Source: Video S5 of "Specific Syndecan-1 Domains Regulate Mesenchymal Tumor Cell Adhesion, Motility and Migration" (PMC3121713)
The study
The authors stably transfect two human mesenchymal tumour cell lines, B6FS fibrosarcoma and STAV-AB malignant mesothelioma, with full-length syndecan-1 (a transmembrane proteoglycan) or truncated variants, all fused to EGFP, and test adhesion, chemotaxis, random movement and wound closure. Cells carrying EGFP alone are the control.

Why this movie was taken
It is the representative random movement film for B6FS cells carrying full-length syndecan-1/EGFP; other videos show the control and truncated constructs. Whether these are weak or strong expressers is not stated. Cells were seeded in a glass-bottom 12-well plate, incubated for 6 h at 37°C, then imaged in normal culture conditions with no wound or imposed gradient described. Single panel, greyscale transmitted-light view with a 10x dry objective; no fluorescence is shown. One frame every 15 min for 16 h (65 frames). No clock or scale bar is visible. In the study, individual cells were tracked to measure total path length and final displacement.

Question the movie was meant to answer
How do individual fibrosarcoma cells carrying full-length syndecan-1 move over 16 h, in how far they travel and where they end up relative to their start?

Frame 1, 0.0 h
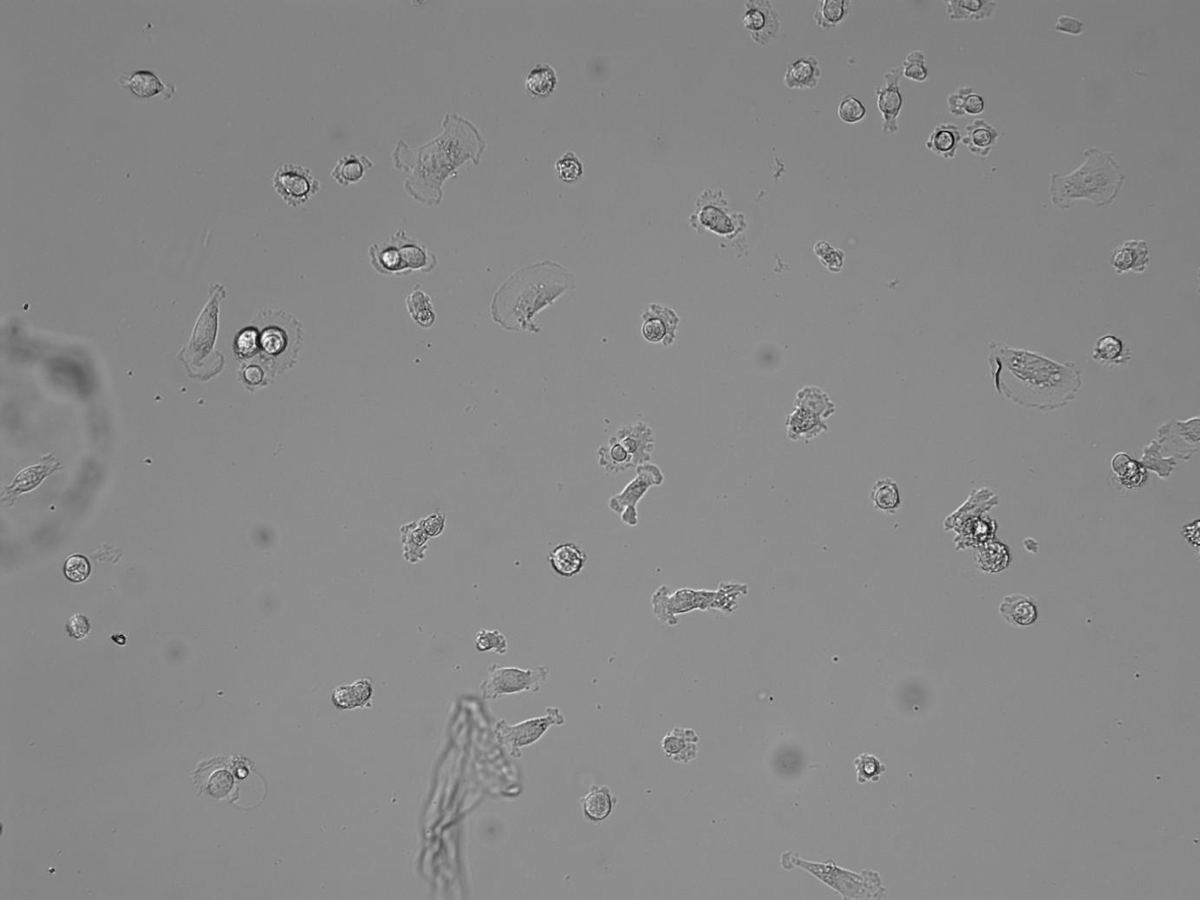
These are human fibrosarcoma cells, sparse enough on glass that most can crawl without touching a neighbour. A mesenchymal cell normally moves by pushing out an actin-driven lamellipodium, anchoring it through integrins, pulling its body forward by actomyosin contraction and releasing its rear. Syndecan-1 could tune several of these steps: in other work its heparan sulfate chains bind matrix proteins and growth factors, it cooperates with integrins, and its short cytoplasmic tail connects to the cytoskeleton. With no imposed gradient or wound, the film probes self-generated movement: total path reports how far a cell travels, while net displacement also depends on how well it holds a direction.

Six hours or more after seeding, spreading is very uneven. Many cells are still compact and refractile, often with only a ragged fringe of thin protrusions, while a minority have flattened into broad lamellae. Some already look polarised, such as the elongated cell in the close-up, with a fan-shaped lamella at one end and a narrow tail at the other, although one frame cannot show that it is moving. The round cells, including the touching bright pair beside it, could be slow spreaders, dividing or dying. Without fluorescence, these differences cannot be tied to syndecan-1 level.

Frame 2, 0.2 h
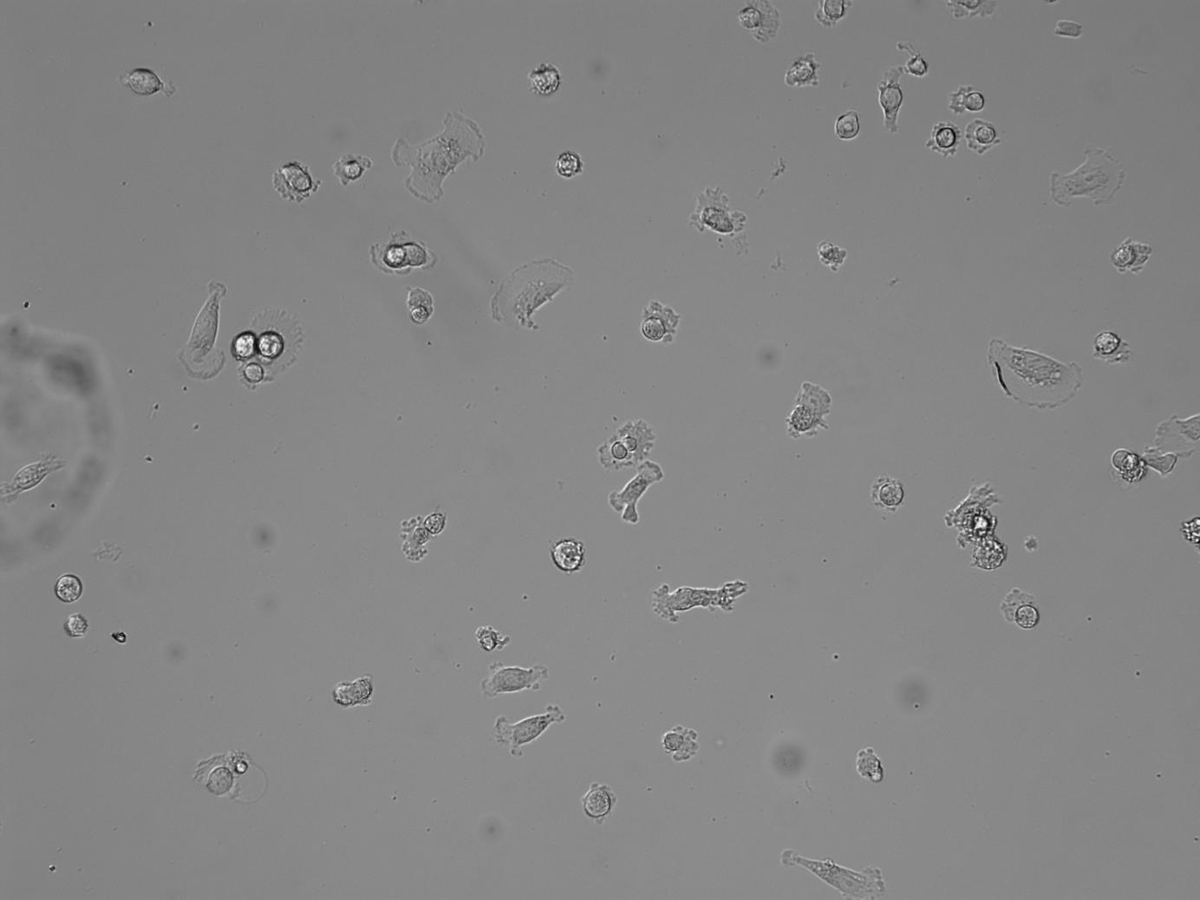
Over these 15 minutes most cells rework their edges rather than travel. Small lobes around compact cells change shape while their bodies stay nearly put; in the touching pair, one cell's fringe now looks like a row of rounded beads. Such lobes suggest blebs, where cortical contraction pushes membrane outward, alongside actin-driven ruffles, but 15-minute sampling cannot separate the two. Without one dominant front, these protrusions would largely cancel one another.

The clearest displacement is by a round cell that moves about one cell diameter or less toward its compact neighbour, while a ragged patch beside its starting position stays behind. The patch may be membrane or adhesive material the cell left as it detached. Because the cell stays round and shows no lamella, it may have rolled or drifted rather than crawled.

The broad flattened cells and the tailed, polarised cell barely advance, so a polarised shape does not yet mean fast migration.

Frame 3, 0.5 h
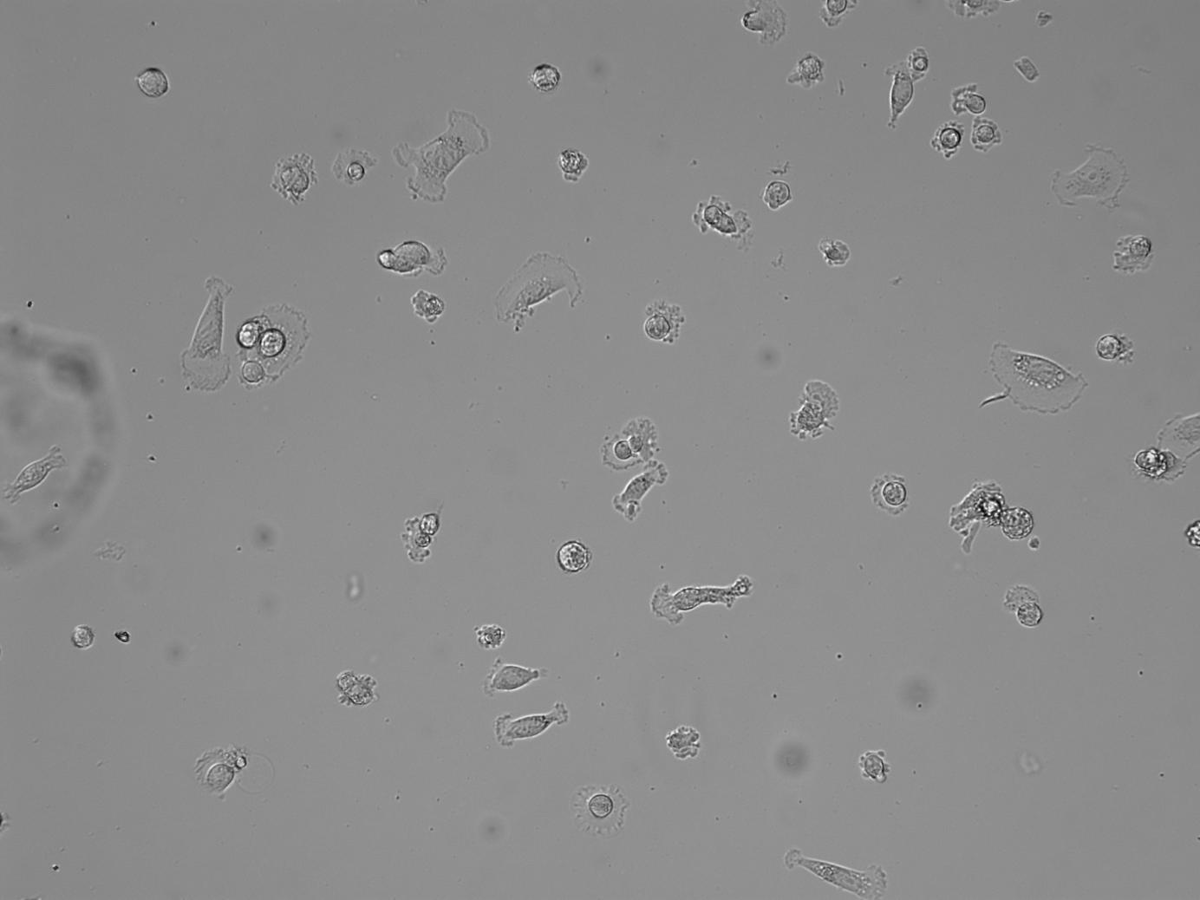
Most of the larger displacements in this interval come from rounded cells that are weakly held to the glass, while firmly spread cells mainly remodel in place. One smooth round cell disappears from its position, and a matching one appears about four cell diameters away; if it is the same cell, it probably rolled or drifted, since it has no lamella and the jump is fast for crawling. Such jumps would inflate path length without reflecting motility.

Cells also adjust their attachment in both directions. One compact cell spreads into a fringe of fine radial protrusions on all sides, so adhesion is growing without a dominant front. Another withdraws the processes at its two ends and rounds up, probably through contraction and adhesion release.

In one touching pair, a round cell swings from below to beside its spread partner, which puts out a narrow process. The contact persists and may act as a pivot, but the driving force is unclear. The tailed cell's broad end edges forward slightly while its tail stays put, so it stretches more than it translocates.

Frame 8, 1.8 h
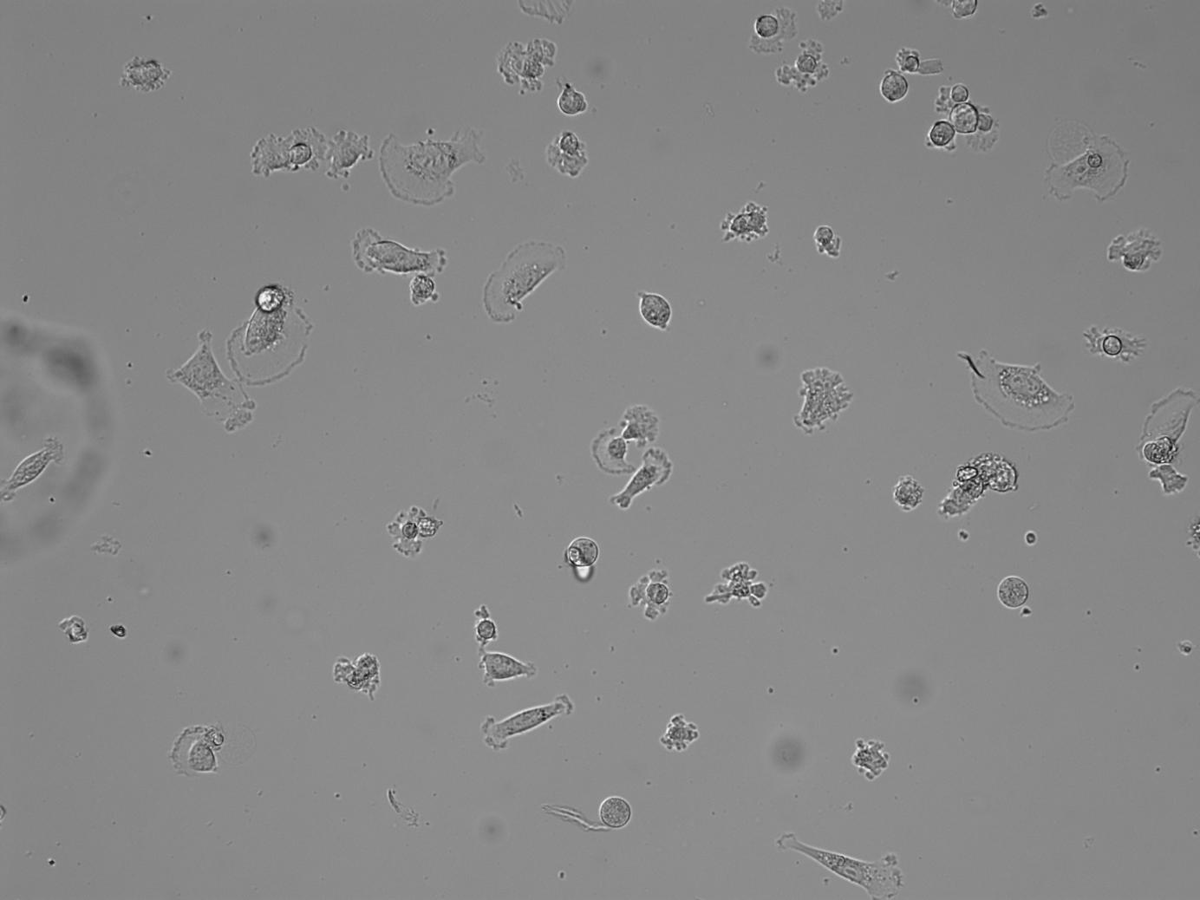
The tailed fibrosarcoma cell now completes a crawling step: its broad front advances and its narrow rear shortens, so the whole cell shifts by nearly half its length. Rear adhesion release, which earlier held it back, probably set the pace. It then becomes angular and puts out a second lobe, so its direction may not hold.

Other cells switch between adhesion and contraction without travelling far. One fringed cell rounds up, spreads into a ragged lamella, then compacts again near its starting place. The cell with fine radial protrusions becomes smooth and round, so the gain in attachment noted earlier was short-lived; mitotic rounding is possible.

A round cell becomes a dumbbell by 1.0 h, then a wider ragged patch, which suggests division and respreading daughters, although a second cell could have arrived. An elongated body also resolves into two compact cells within 15 minutes, either late daughters or neighbours parting. Such splits would complicate tracking.

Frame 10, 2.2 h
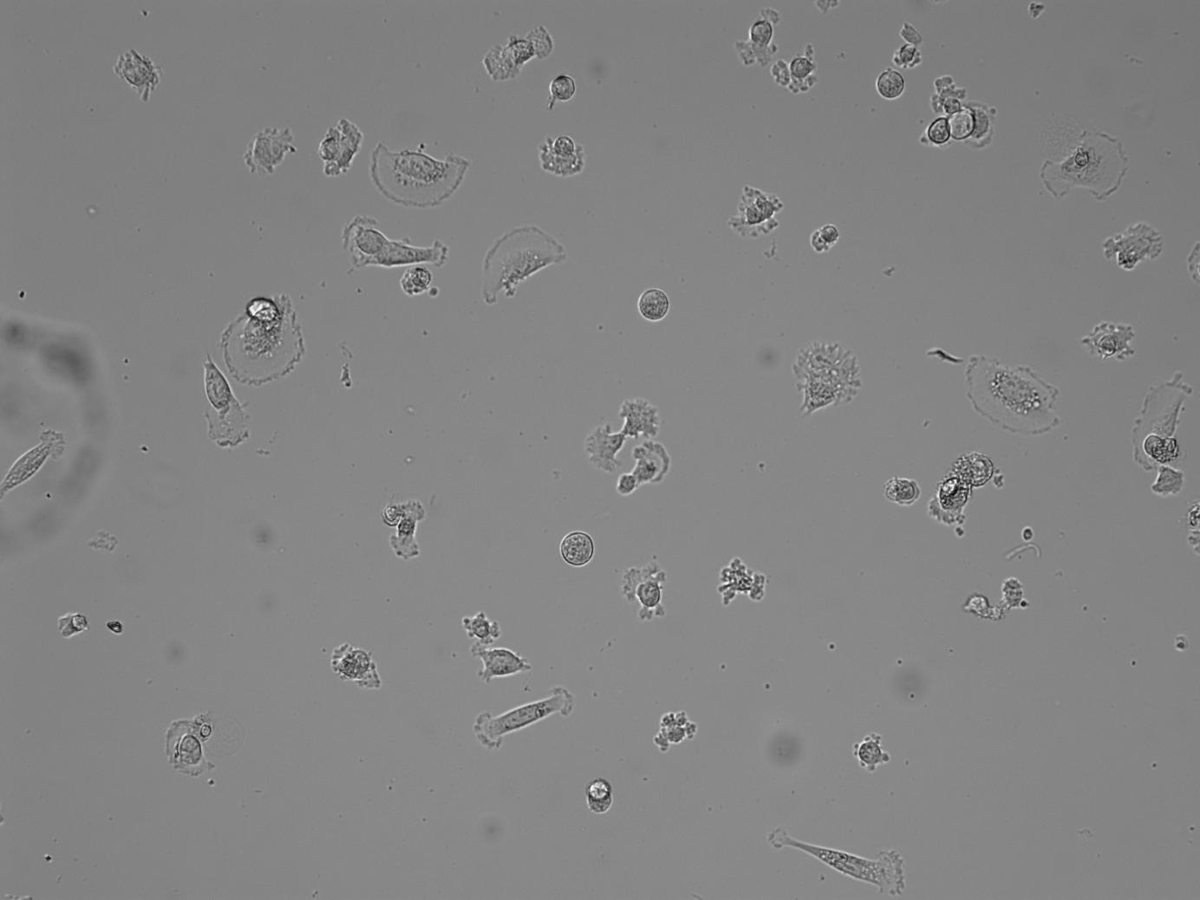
Part of the rounded population is cycling rather than failing to attach. One smooth sphere, unchanged through 2.0 h, is replaced within the next 15 minutes by two smaller, ragged cells side by side. This fits mitotic rounding followed by cytokinesis and early respreading of the daughters, though neither furrow nor chromosomes were caught. Another cell draws in its two pointed ends and becomes a smooth sphere, perhaps entering mitosis, although simple detachment looks the same. Each division interrupts migration and splits a track.

The angular cell settles its competing lobes. It elongates by 2.0 h, then pulls its narrow rear toward its lamella, making a modest net advance. One end probably won the front while contraction released the other.

Elsewhere, protrusion does not yield travel. A broad fan-shaped cell fills in its concave side and becomes a near-stationary oval, losing polarity, while a compact ragged cell extends a wider radial fringe. In one touching row, contacts break, leaving two separate cells.

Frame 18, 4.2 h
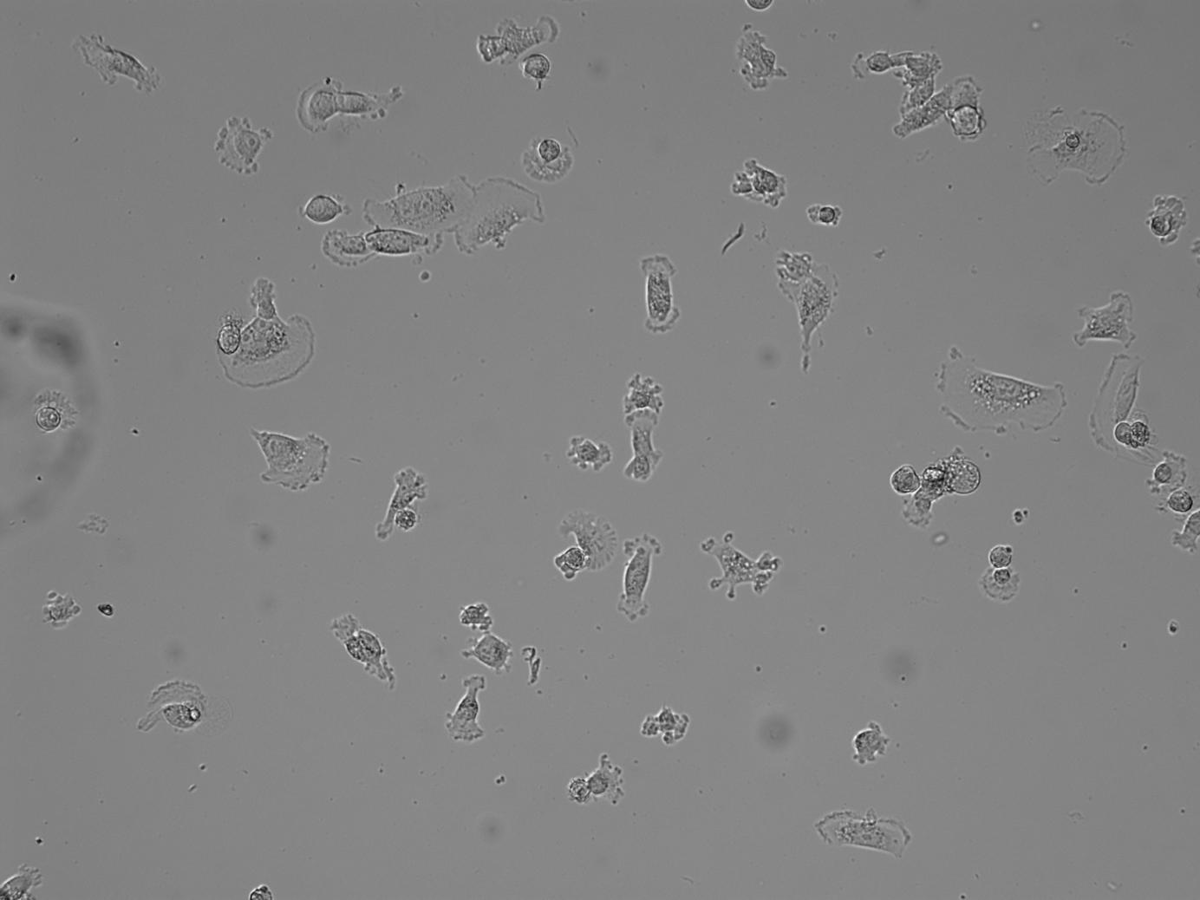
More fibrosarcoma cells now turn attachment into a front–rear axis, and one uses it to travel. The angular cell below the refractile body's host crawls about three round-cell diameters in 2 h, with a broad lamella ahead and a tapered tail that follows, turning gradually on the way. With no imposed gradient, this persistence is probably self-generated. The cell with the wide radial fringe narrows from 2.5 h and by 4.0 h has a single tail with a compact body, perhaps a second cell, at the other end.

Rear release elsewhere shifts cells without frontal gain. A bipolar cell stays stretched through 3.5 h, then withdraws most of its rear by 4.0 h, and a long-tailed cell shortens similarly after 4.0 h.

Two broad lamellar cells meet by 4.0 h and now abut, so random paths are not always independent.

Two smooth spheres leave rounding differently. One leaves a fan-shaped cell beside a compact one, consistent with division. The other splits into two round daughters by 2.8 h, but these stay pressed together and share one smooth elongated outline by 3.5 h; cytokinesis may have failed late, or the daughters overlap too closely to separate.

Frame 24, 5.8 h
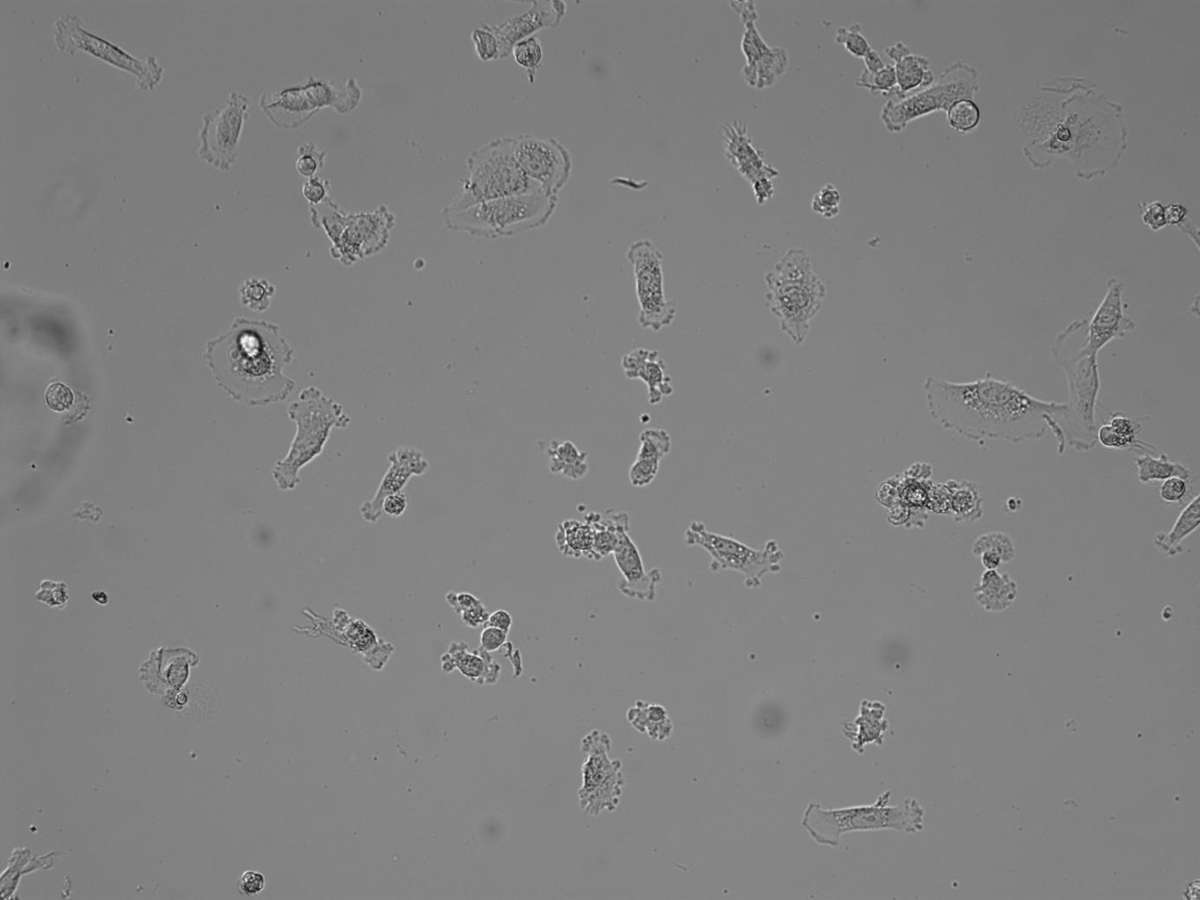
Mitosis is now interrupting several tracks, and the evidence is stronger than before. Near one edge, a ragged cell rounds into a smooth sphere by 4.8 h, stays spherical through 5.2 h and is replaced by two ragged cells at 5.5 h. A sphere held for roughly 30–60 minutes fits mitotic rounding, with the daughters then starting to readhere. Two other smooth spheres also give way to paired cells, by 5.2 h and 5.5 h.

Contacts increasingly shape the paths. A small angular cell stretches into contact with its elongated neighbour by 5.0 h, and the broad cell beside it narrows one end into a process touching the same neighbour; all three then barely travel. Thin fibres already join the round bodies at that neighbour's far end to a small cell beyond. Elsewhere, the abutting lamellar pair gains a third cell and becomes a compact cluster by 5.8 h, probably held by cell–cell adhesion.

The cell that crawled earlier loses its persistence: it rounds twice, at 4.5 and 5.2 h, respreads between and swings its front toward the refractile body's host. That host parts from a small ragged cell as the neck between them breaks by 5.8 h, leaving the refractile body over its centre; overlap, engulfment or death could explain that. The cell with the single tail draws it in after 5.2 h without clear frontal advance, recoil more than crawling.

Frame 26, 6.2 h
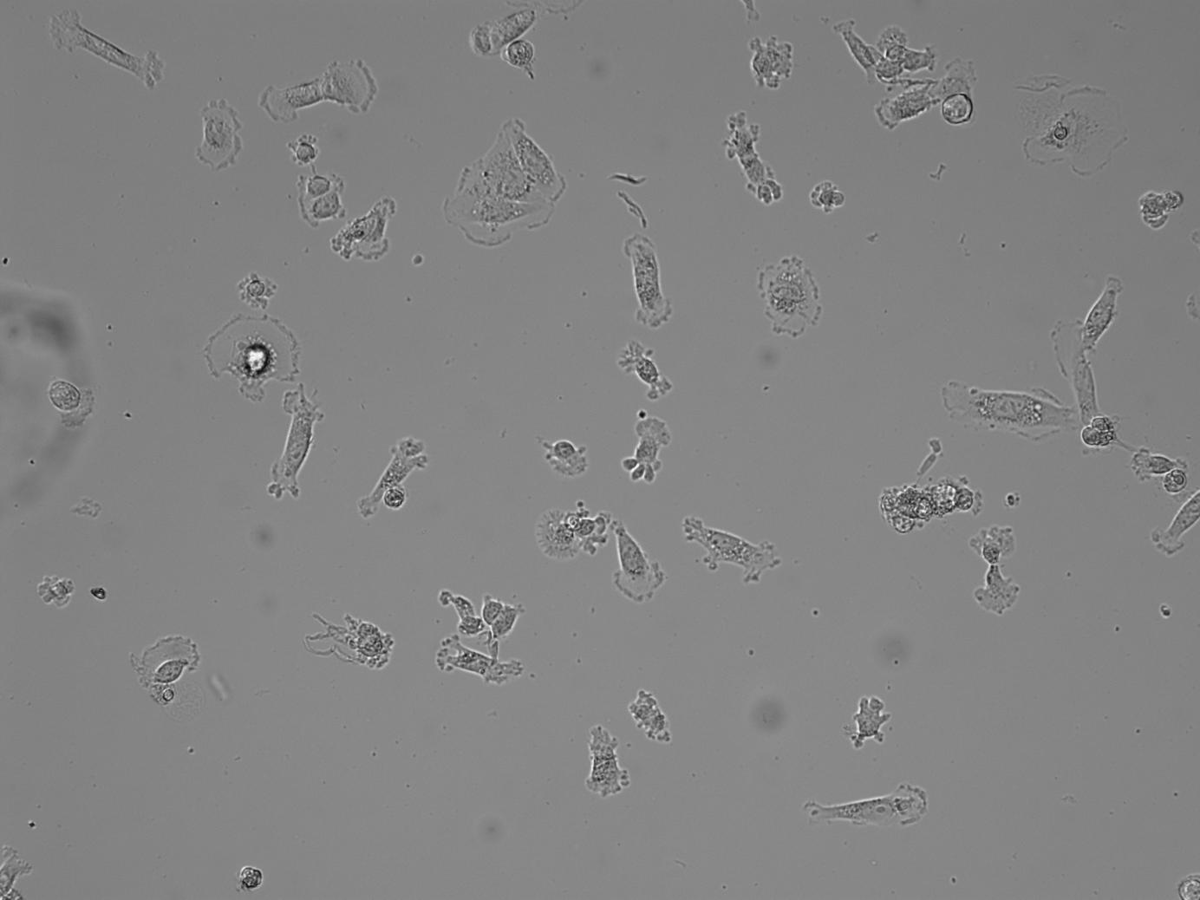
Cells are polarising mainly by collapsing surplus edge rather than advancing. The isolated elongated cell loses the broad lamella at one end within 15 minutes, keeping a narrow tail there and a fan at the other, yet its ends stay almost where they were. Local contraction probably sets this axis before travel begins. The cell that crawled earlier likewise narrows into a rod below the refractile body's host without moving on. Another long cell snaps into a compact, ragged body by 6.0 h, again rear recoil, while a compact cell trailing branched fibres rounds up with those fibres still anchored.

Contacts differ in strength. The broad cell narrows and draws in its free edge but stays joined to its elongated neighbour, so the contact probably acts as an anchor. The lamellar trio changes from rounded to triangular without parting. Elsewhere, an elongated cell leaves a cluster by 6.2 h while a compact member spreads radially.

The refractile body shifts but stays within its spread host's outline, making brief overlap less likely; engulfment remains unproven.

